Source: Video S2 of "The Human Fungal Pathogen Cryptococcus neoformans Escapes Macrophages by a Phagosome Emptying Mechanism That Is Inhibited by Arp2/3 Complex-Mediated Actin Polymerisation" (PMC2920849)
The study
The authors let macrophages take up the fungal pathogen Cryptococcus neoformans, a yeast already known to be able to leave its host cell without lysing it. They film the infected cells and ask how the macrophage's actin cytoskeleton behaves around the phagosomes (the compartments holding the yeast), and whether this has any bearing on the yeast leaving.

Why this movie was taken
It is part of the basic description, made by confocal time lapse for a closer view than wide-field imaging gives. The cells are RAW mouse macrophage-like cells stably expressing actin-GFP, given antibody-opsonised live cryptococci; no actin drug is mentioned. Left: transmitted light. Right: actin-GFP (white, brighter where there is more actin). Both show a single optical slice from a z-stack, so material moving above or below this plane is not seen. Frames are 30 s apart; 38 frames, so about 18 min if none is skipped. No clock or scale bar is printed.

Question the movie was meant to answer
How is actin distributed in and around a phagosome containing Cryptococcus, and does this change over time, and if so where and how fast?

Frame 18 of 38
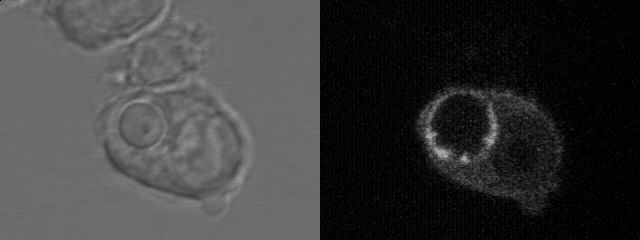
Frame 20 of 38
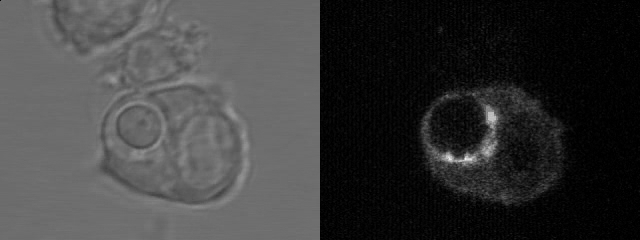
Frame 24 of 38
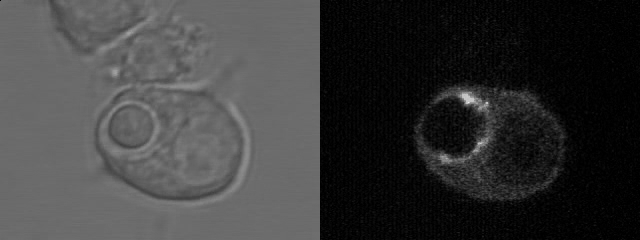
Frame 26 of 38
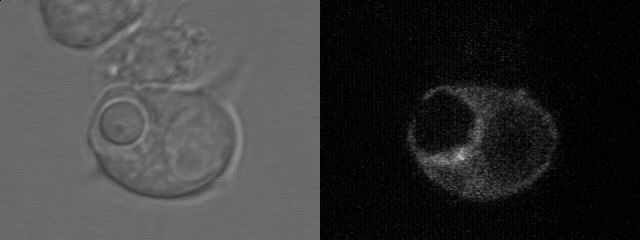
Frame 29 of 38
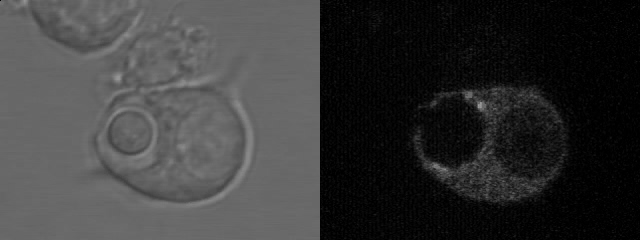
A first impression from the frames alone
The actin peak makes one circuit and a second, partial one in the same direction, restarting near the same junction. Seen: the peak goes from deep-outer clumps (frame 21) to the deep face, nuclear side and debris-facing side (frame 24). A patch at the deep-face/cortex junction (frame 25) is followed by peaks on the deep face (26) and nuclear side (27). The junction lights again at frame 28. The debris-facing foci at frame 29 could be the delayed end of the second circuit. Restarts are about 90-120 s apart. Inference: an excitable actin wave with a pacemaker site and a preferred direction. Other stretches brighten behind the peak and the last junction arc does not travel, so independent flashes remain possible.

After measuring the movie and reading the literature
Actin brightness sweeps twice around a yeast compartment
On one yeast-holding compartment in one macrophage, the brightest actin patch swept the same way on two successive partial passes from about the same edge, but the shared direction may be chance and frames 30 s apart cannot show that a wave travelled.

A direction for this actin wave is not established. The tests first: correcting for the choice of frames leaves p=0.06-0.11; a correlation using all the rim light is not significant (p=0.27); earlier frames of the same flash show no bias; and the one other confocal phagosome, S4, holds a stationary bright cap.

What is seen is one phagosome with two partial sweeps. I refitted the yeast compartment in every frame and unrolled its rim. In frames 21-24 the brightest point goes from the deep, cortex-facing edge (110°) over the deep face (50°) and nuclear side (340°) to the debris side (305°). Frame 25 relights the edge (130°), then 65° and 350° follow; frame 28 returns to 110° without a clear sweep after it, and frame 29 has two near-equal spots. All 5 of 5 short steps agree, but three further steps are jumps of 120-175°. Drift, repeated frames and saturation do not explain the order.

'Circuit' is wrong: 0 of 2 sweeps closes. They span about 165° and 140°, and the cortex-facing rim has faded below cytoplasm level and is not crossed.

Whether anything travels is untested. Steps of 35-75° are about the patch's own width, and one frame earlier the next site is usually near the rim median. At 30 s per frame a front, a relay of neighbouring flashes and an aliased faster motion look alike. Change within depth is supported by Fig 1E's orthogonal views and by S3, the same cell, though S3 agrees only with a one-frame offset (r=0.83) and not at zero offset.

The paper already says of these videos that actin appears at multiple sites and moves 'in waves or ruffles around the phagosome', and Fig 1E prints these frames. Figs 2, S1, S2 and S4 add no angular information. A useful parallel is actin cycling through mitochondria: some cells run persistently one way, most are stochastic, and there is no overall bias. One phagosome cannot tell such a run from a preference.

Verdict: the wave is in the source; two same-way partial sweeps in one phagosome are a small addition; a pacemaker, excitability and preferred direction are inference. Z-stacks every 2-5 s on many phagosomes would decide.

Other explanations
1. Independent flashes at a few favoured stretches, in order by chance. For: corrected p=0.06-0.11 and no leading edge, all-light p=0.27, no bias in frames 15-20, S4 stationary, 'multiple sites' in the text. Against: 5 of 5 short steps agree. About 40%.
2. Sampling alias: motion faster than 30 s frames, so the direction may be false. For: restarts only 3-4 frames apart; flashes last 1-2 min in the source. Not testable here; about 15%, overlapping others.
3. Slice effect: sheets crossing the plane. Against: Fig 1E depth views and S3 at one-frame offset. For: S3 fails at zero offset; jumps seen in one plane in mitochondrial actin cycling proved to be passage through other planes, so an out-of-plane path across the 24-25 gap stays possible. As whole explanation 10%.
4. Drift, rotation, saturation, repeated frames. Against: checks. Under 3%.
5. Start site is only overlap of rim and cortex. For: it lies where they meet. Against: it dims at frames 22, 26, 27. About 10%.

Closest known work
PMC2920849 (opened): nearest; the same movie, already reports waves or ruffles around the phagosome. Left as new: only the same-way, same-start order of 2 partial sweeps in 1 phagosome.
PMC5056443 (opened, keyword passages): nearest outside the source. Actin in HeLa cells passes stepwise to adjacent mitochondrial groups, some cells persistently clockwise or anticlockwise, but most stochastic and with no overall bias; needs Arp2/3 and formins; 14 min cycle, step every 3.7 min. Same: adjacent relay and occasional one-way runs. Differs: mitochondria, slower, no phagosome. It warns that a one-way run in one cell need not mean a preferred direction.
PMC2851664 (opened, keyword passages): planar Dictyostelium actin waves with Arp2/3, able to change direction; not a closed phagosome.
PMC12111861 (opened, keyword passages): waves in macrophage 2-D frustrated phagocytosis.
PMC3022777 (opened, keyword passages): phagocytic cup curvature; no circulating wave in the passages returned.
PMC5900056 (opened): Cryptococcus in Dictyostelium; no match for flash, wave, rotat.
Yam and Theriot, Liebl and Griffiths: cited by the source for repeated actin cycles on phagosomes; not found by search, not opened.

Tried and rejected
Window-corrected shuffle test: p=0.06 and 0.11. Whole-rim correlation: not significant in any window. Frames 15-20 as held-out test: no bias. Leading-edge test: next site usually near the rim median one frame before. S4 as replicate: stationary cap, weak test because the cortex ruffles beside it. S3 at zero offset: r=0.50, p=0.14; only a one-frame offset agreed, and it cannot give handedness. S1 and S9 too coarse. Searches for one-way actin on a phagosome found none, weak evidence of absence.

